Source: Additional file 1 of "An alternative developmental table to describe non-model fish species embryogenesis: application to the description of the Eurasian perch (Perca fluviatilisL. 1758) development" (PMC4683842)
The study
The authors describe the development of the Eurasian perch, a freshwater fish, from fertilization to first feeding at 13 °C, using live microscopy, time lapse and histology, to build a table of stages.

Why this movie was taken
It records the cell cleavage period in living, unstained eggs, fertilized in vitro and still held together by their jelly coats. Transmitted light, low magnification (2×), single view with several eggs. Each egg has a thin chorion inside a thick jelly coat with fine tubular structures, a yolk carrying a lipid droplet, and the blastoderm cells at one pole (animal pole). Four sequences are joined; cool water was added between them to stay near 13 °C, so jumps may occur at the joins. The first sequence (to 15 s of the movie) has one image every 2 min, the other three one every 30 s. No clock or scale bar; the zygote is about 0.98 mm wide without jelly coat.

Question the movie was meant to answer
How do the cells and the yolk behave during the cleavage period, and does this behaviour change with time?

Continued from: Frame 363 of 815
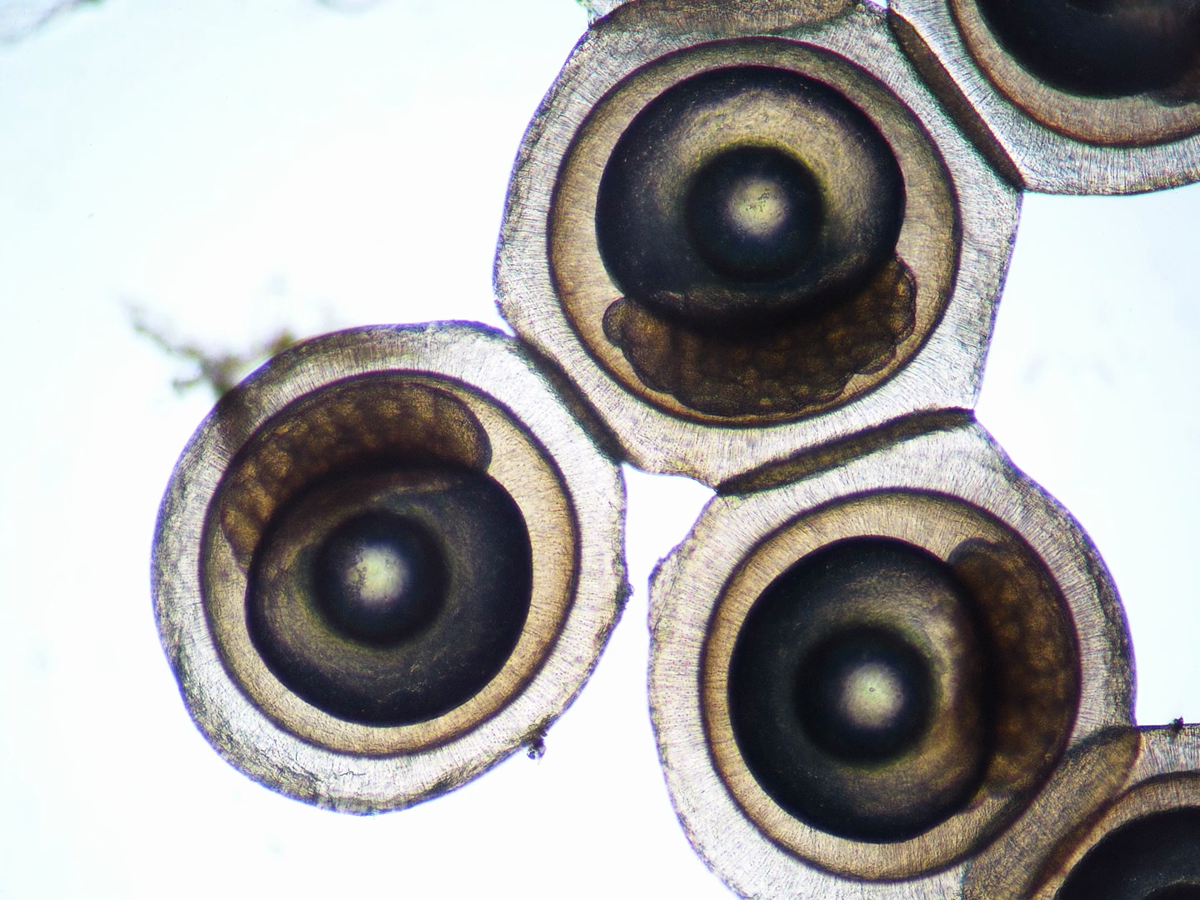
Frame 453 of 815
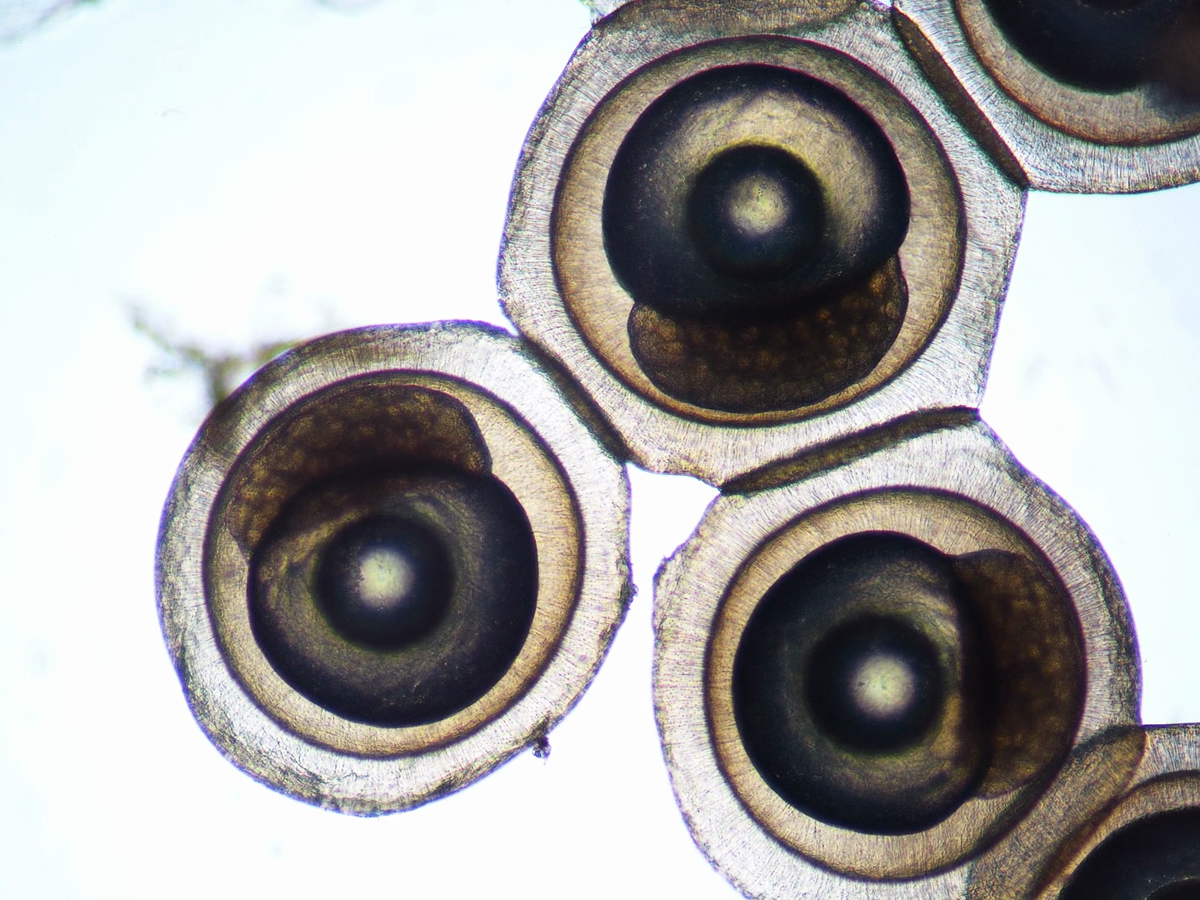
The embryos complete another full cycle, probably the seventh cleavage, leaving them at roughly 128 cells if the earlier count holds. In the upper embryo the scalloped cap smooths as its cells press together. New furrows then break its edge into smaller lobes, and these settle into a nearly smooth cap with a finer mosaic. The other two embryos change at about the same times, so the divisions remain close to synchronous, as expected while maternal factors still drive the Cdk1 oscillator.

The yolk still takes part. As the lobes subside, the cap of the upper embryo narrows by about 5% and the yolk beneath keeps a pointed shoulder; the cap widens slightly when lobes return, then narrows again, for a net loss of nearly a tenth. Contraction at the margin or in the yolk cortex thus probably still follows cell rounding, though tilt may contribute.

The cycle seems faster than before. The sixth furrows were forming near frame 363 and the seventh appear near frame 415, about 52 movie frames later, against roughly 74 for the previous cycle. If each image now fills one frame, that is about 26 min instead of 37, although time lost at the join would lengthen it. Slight warming of the dish, or a real shortening of the cycle, could explain the change.

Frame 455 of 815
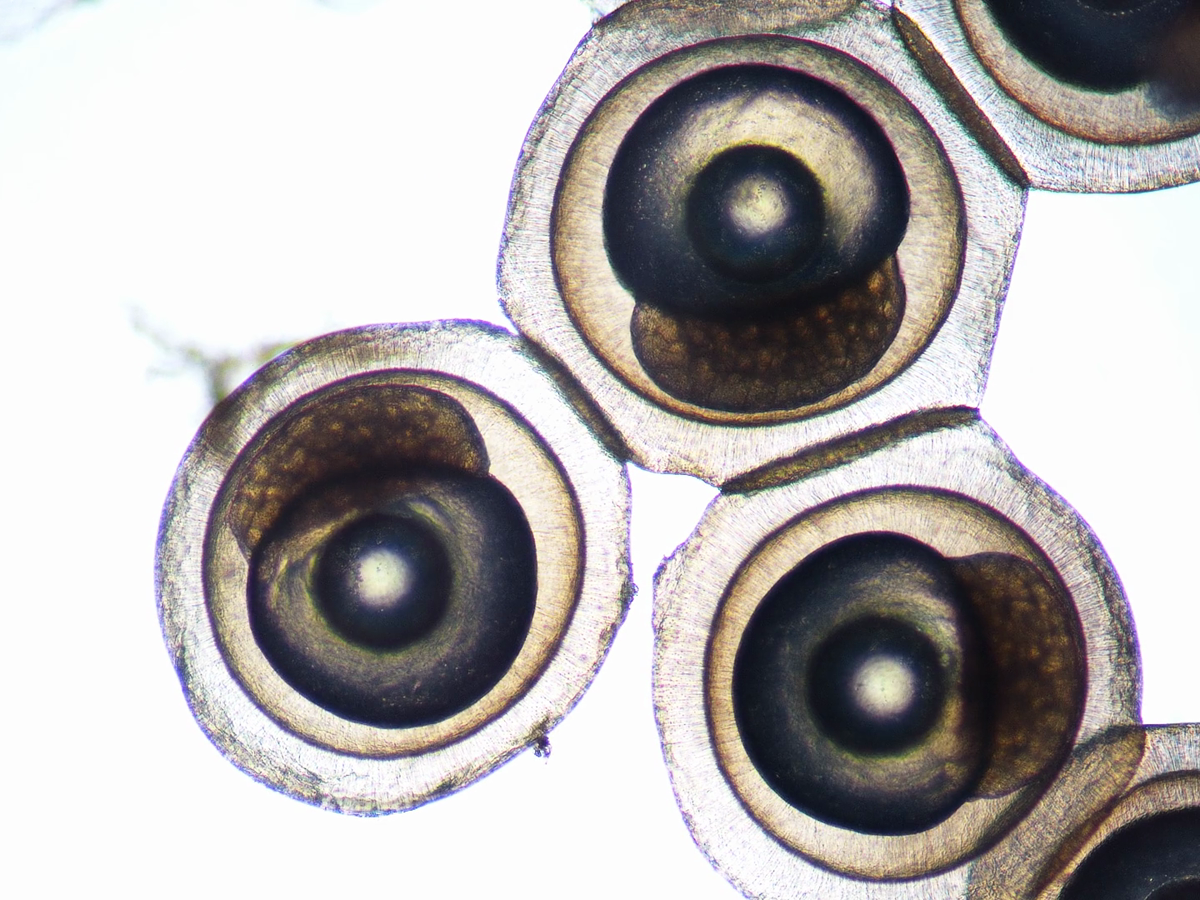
The embryos stay in the compact, adherent phase that followed their last cleavage, probably the seventh; none shows a new round of furrows. In the upper embryo the smooth cap keeps its pressed-together cells and the notch against the yolk, and its base is perhaps a touch narrower. The upper margin of the lower-right cap may also have drawn in slightly, while the left cap is essentially unchanged. This would fit contraction at the margin or in the yolk cortex continuing after the cells have flattened, as in earlier cycles, but the shifts are too small to be sure.

The blastomere mosaic looks crisper mainly because the illumination abruptly brightened, possibly at another join between sequences, so it should not be read as division. Yolks and droplets hardly move, so if time was lost here, it was probably short, or the embryos happened to be caught at a similar phase.

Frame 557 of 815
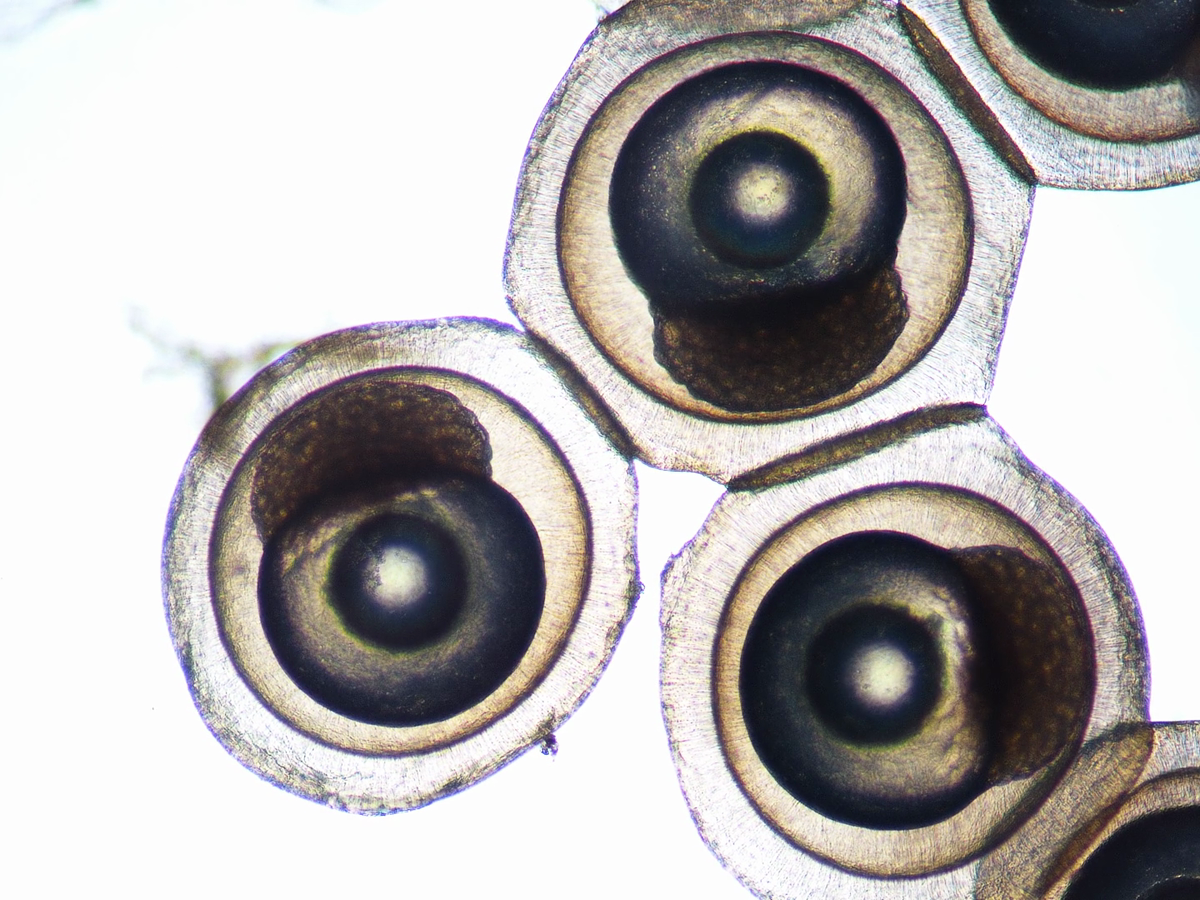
The embryos complete another near-synchronous cleavage, probably the eighth, and then enter the next, which would take them from about 256 toward 512 cells. The smooth caps first break into small lobes as daughters round up, these press together again, and a finer scalloping then appears in the upper and left embryos. The two rounds of lobes in the upper cap are strongest near frames 485 and 545, about 60 movie frames apart. The mosaic becomes finer without the cap enlarging, so these are still divisions without growth. The embryos keep close step, as expected if maternal Cdk1 oscillations still pace them.

The caps of the upper and left embryos narrow by nearly a tenth overall, perhaps through margin contraction and tighter cell packing, although slight turning could contribute. The left yolk stays nearly round, without its earlier pointed shoulders, so its gross deformation is weakening. Its surface beside the cap still keeps the beat: bright, cell-sized bumps appear there near frame 491, fade by about 529 and return near 557, and the yolk's far side shows no such cycle. They may be marginal blastomeres bulging over the yolk, or folds in a yolk cortex that still contracts with each division. The coupling is thus shrinking toward the margin, perhaps as furrows separate more cells from the yolk; this movie cannot show those connections.

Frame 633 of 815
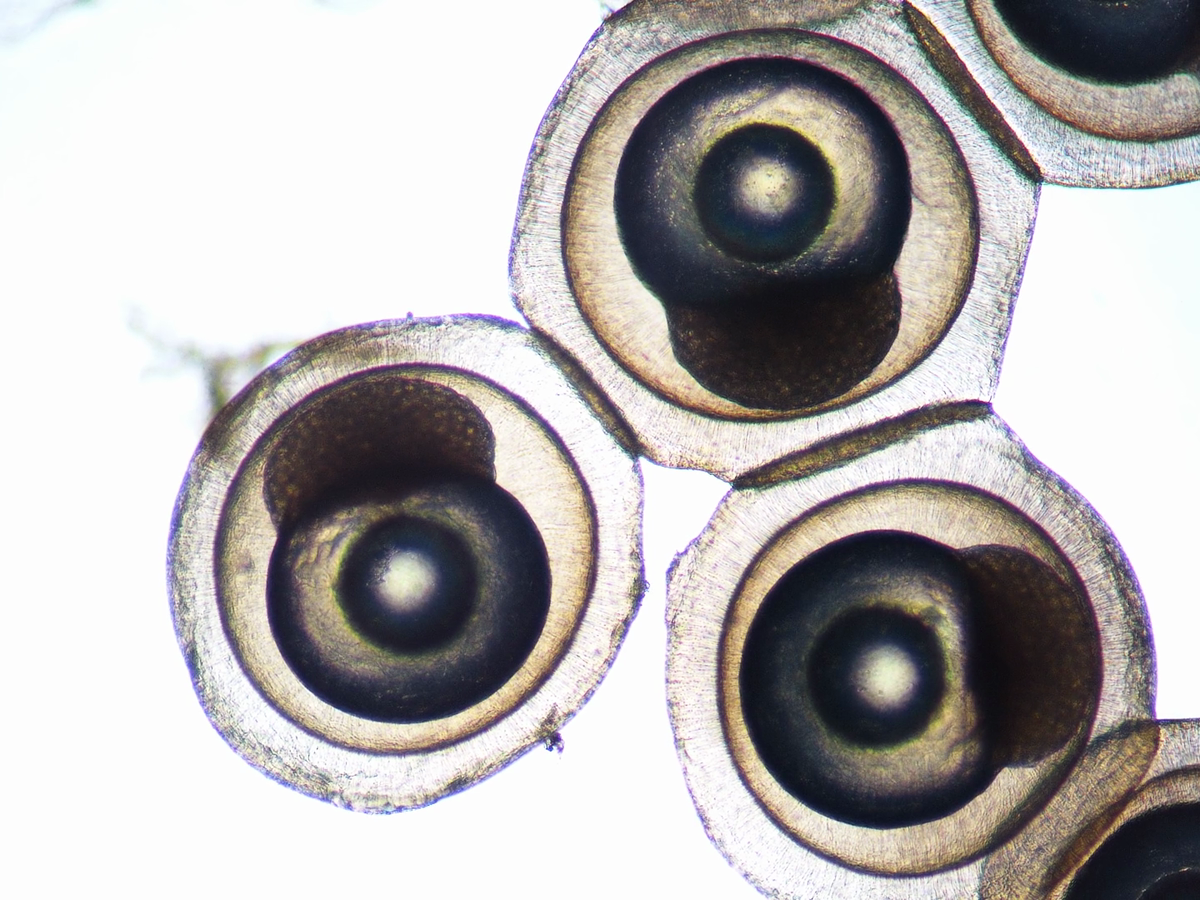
The embryos finish the ninth cleavage and pass through what is probably the tenth, approaching a nominal 1,000 cells, though none can be counted here. In the left and upper embryos the scalloped edge smooths as daughters press together, small lobes reappear near frame 600, and the edge smooths again. The lobes are now shallow and the mosaic very fine, so each cell's rounding barely shapes the cap. The caps still change nearly together, so a shared maternal Cdk1 rhythm probably persists; in zebrafish, cycles begin to lengthen and lose synchrony at about this cell number.

The upper cap narrows by nearly a tenth and the left one slightly, without growing clearly taller, and both bulge over a sharper neck at the yolk. Closer cell packing and margin tension could produce this, though turning may contribute. The yolks stay nearly round, but the yolk surface beside the cap still cycles: in the left and lower-right embryos its bumps fade by about frames 580-595 and return near 618, shortly after the lobes on the upper cap. Contraction at the margin therefore probably still follows each division, although it no longer deforms the whole yolk. In zebrafish, marginal cells collapse into the yolk around the midblastula transition to form the yolk syncytial layer [PMC2873407]; nothing here identifies that layer.

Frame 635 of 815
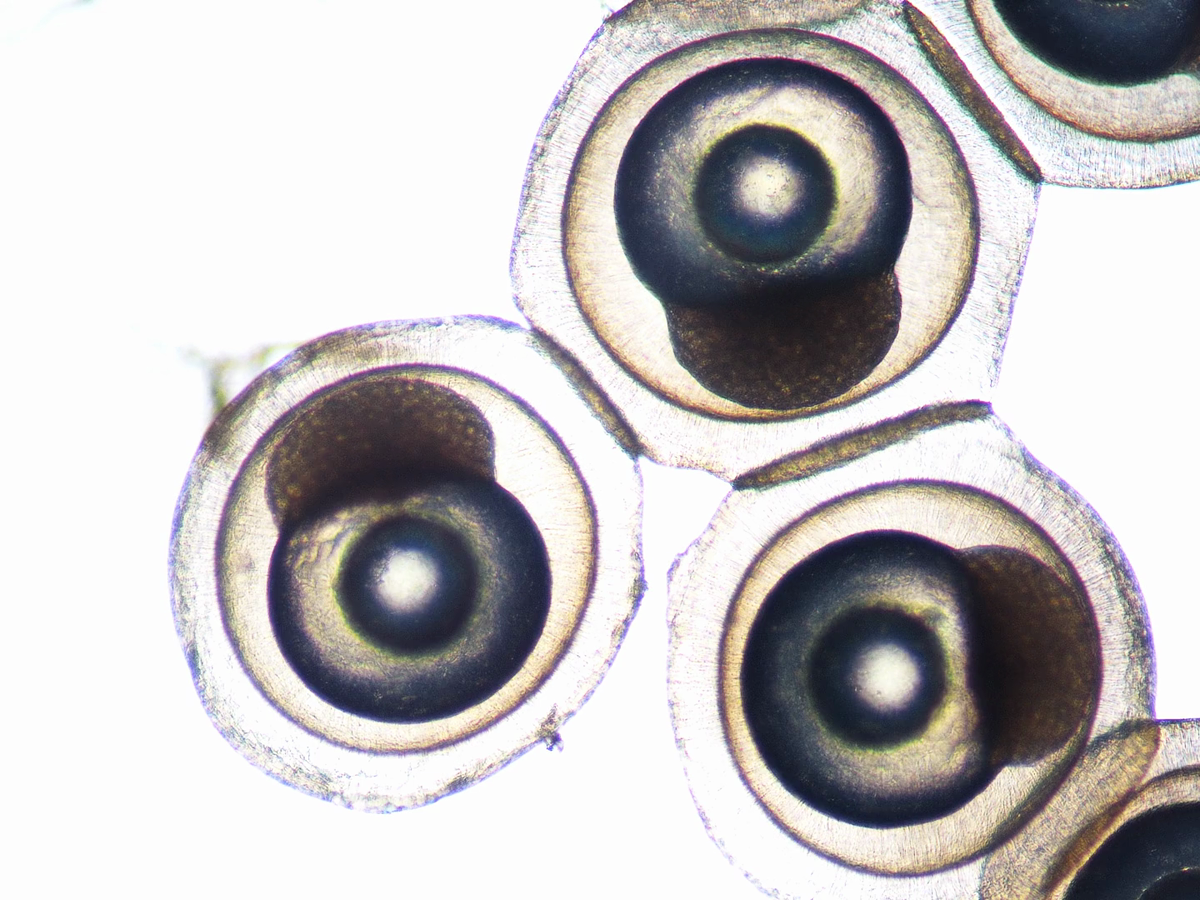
The embryos stay in the compact phase after what is probably the tenth cleavage, and none visibly divides, rounds up or contracts. The caps keep their smooth outlines, fine mosaics and sharp necks against the yolk, while the yolks stay nearly round and the lipid droplets hold their places. Such fine cells could still be replicating DNA or entering mitosis without changing the cap's outline at this magnification.

The illumination brightens abruptly, as it did near frame 455, so this is probably the last of the three joins. The cells look clearer for that reason, and the slight inward shift of the left egg's edges is too small to read as contraction. If cool water was added here, the embryos came through without obvious turning or deformation. Their matching state suggests that little time was lost, or that they were caught at a similar phase, so cycle length should not be measured across this point.

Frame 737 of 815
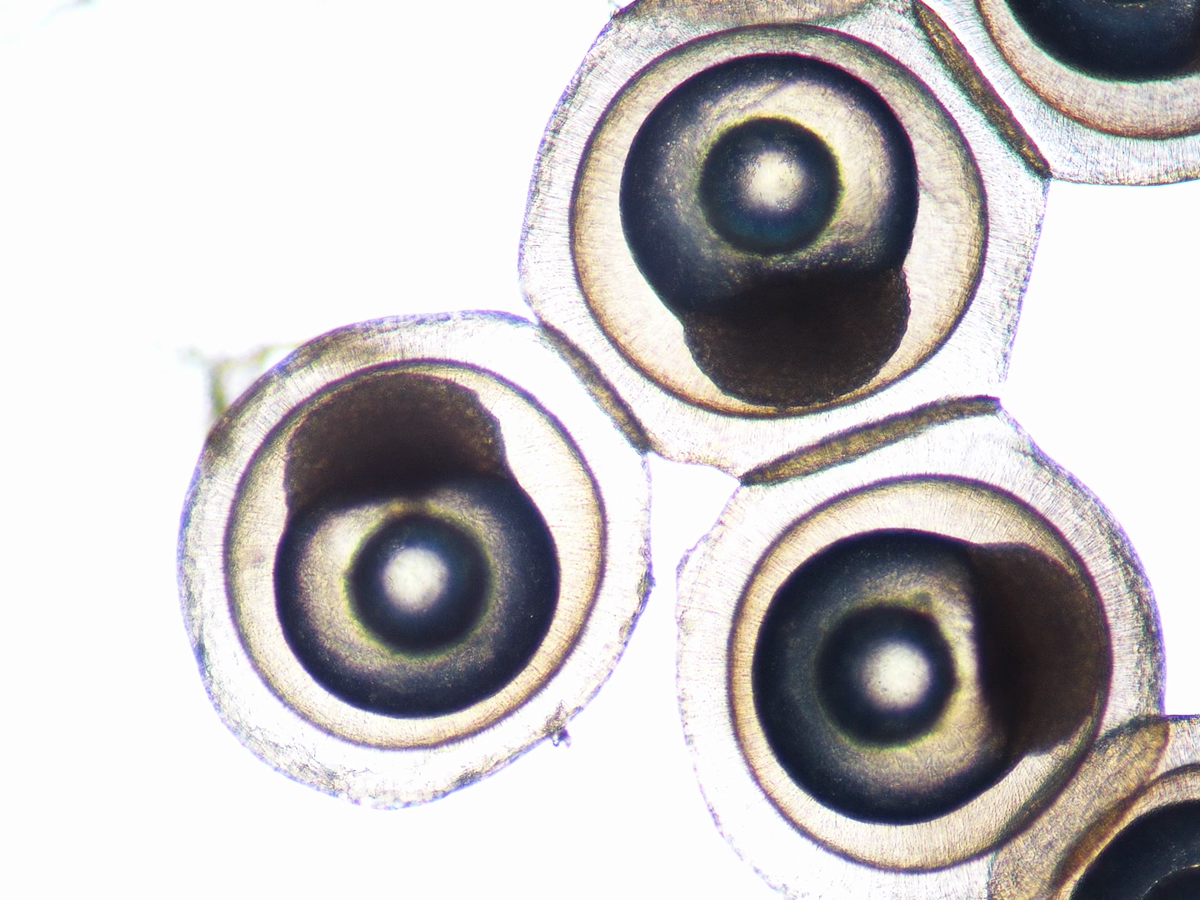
The embryos continue into very late cleavage, with an eleventh division that would take them nominally toward 2,000 cells. In the upper and left embryos a fine beading of the cap edge returns together, strongest near frame 661, and then smooths, about 58 movie frames after the previous round. The shared cell-cycle rhythm therefore probably still holds in these two embryos. A further, much weaker round may touch the upper cap near frame 720, but each cell's rounding is now tiny beside the whole blastoderm, so whether all cells still divide together is unclear. The mosaic becomes finer without the caps enlarging.

The caps also narrow slightly. In the left embryo both flanks lose their overhang and meet the yolk more directly, and the upper cap tapers more on one side. Closer packing or tension at the margin could reshape the flanks, though a slight turn may contribute.

The yolks stay round. Ripples beside the left and lower-right caps fade by about frame 655, return near 680-690, just after the beading, and fade again. This is probably the same marginal activity as in earlier cycles, now weaker, while the large contractions of early cleavage are gone. No spreading of the blastoderm over the yolk is seen, so epiboly has not visibly begun.

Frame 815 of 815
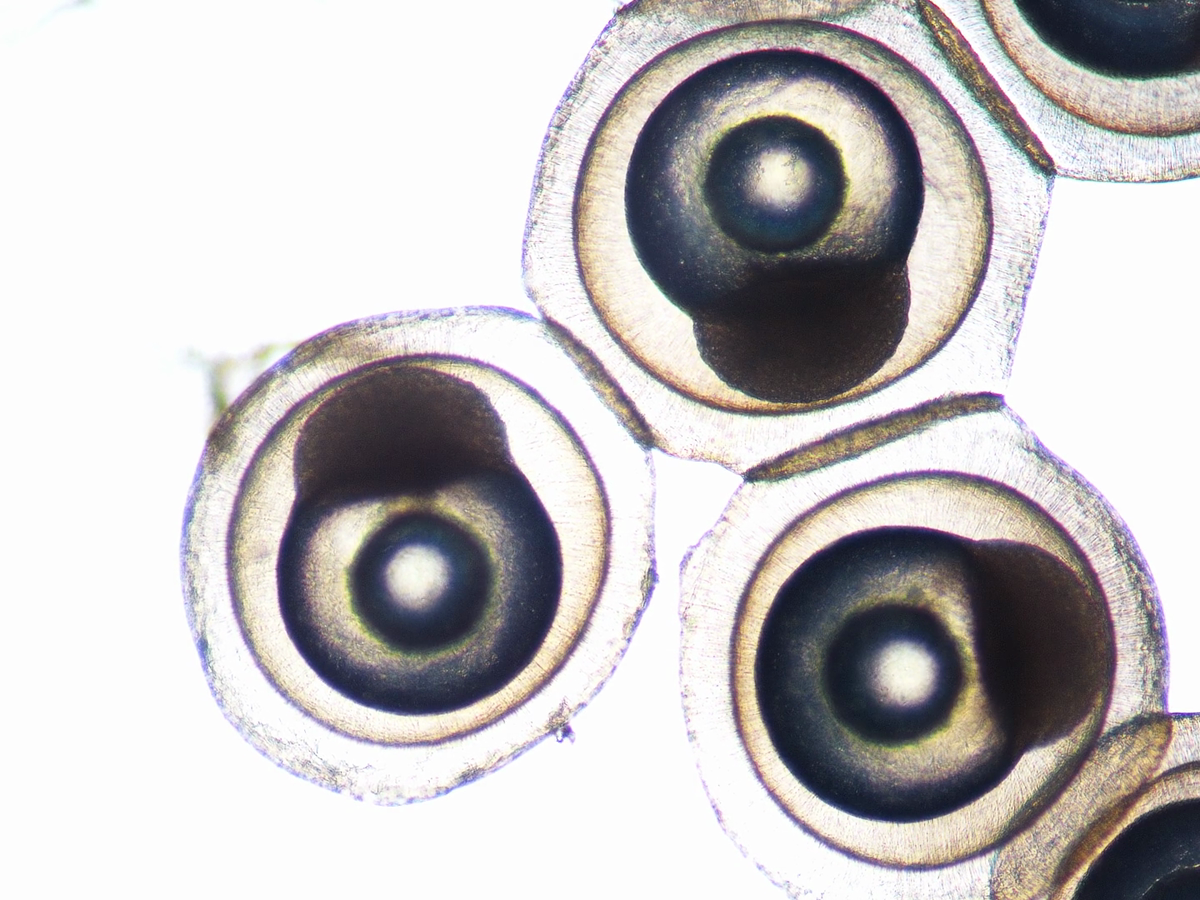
The embryos end the movie in late cleavage, with blastoderms that pack into slightly narrower, rounder mounds while the yolks stay nearly round. The caps narrow by about 3-5%, and the flanks of the upper and left caps that had sloped straight onto the yolk round up and meet it at a clearer neck again, so the neck comes and goes. Tighter cell adhesion and cortical tension at the margin could produce this, with some turning possible. The cap edge stays finely beaded, so divisions probably continue, but no further round of beading or of ripples beside the cap stands out. Cells too small to shape the edge, or cycles losing step, would both hide one.

Across the movie, cell rounding and flattening recur with the divisions, while the strong yolk deformations fade after the early cycles and shrink to ripples beside the cap. Separation of most blastomeres from the yolk would probably explain this uncoupling. No cells spread over the yolk, so epiboly has still not visibly begun.

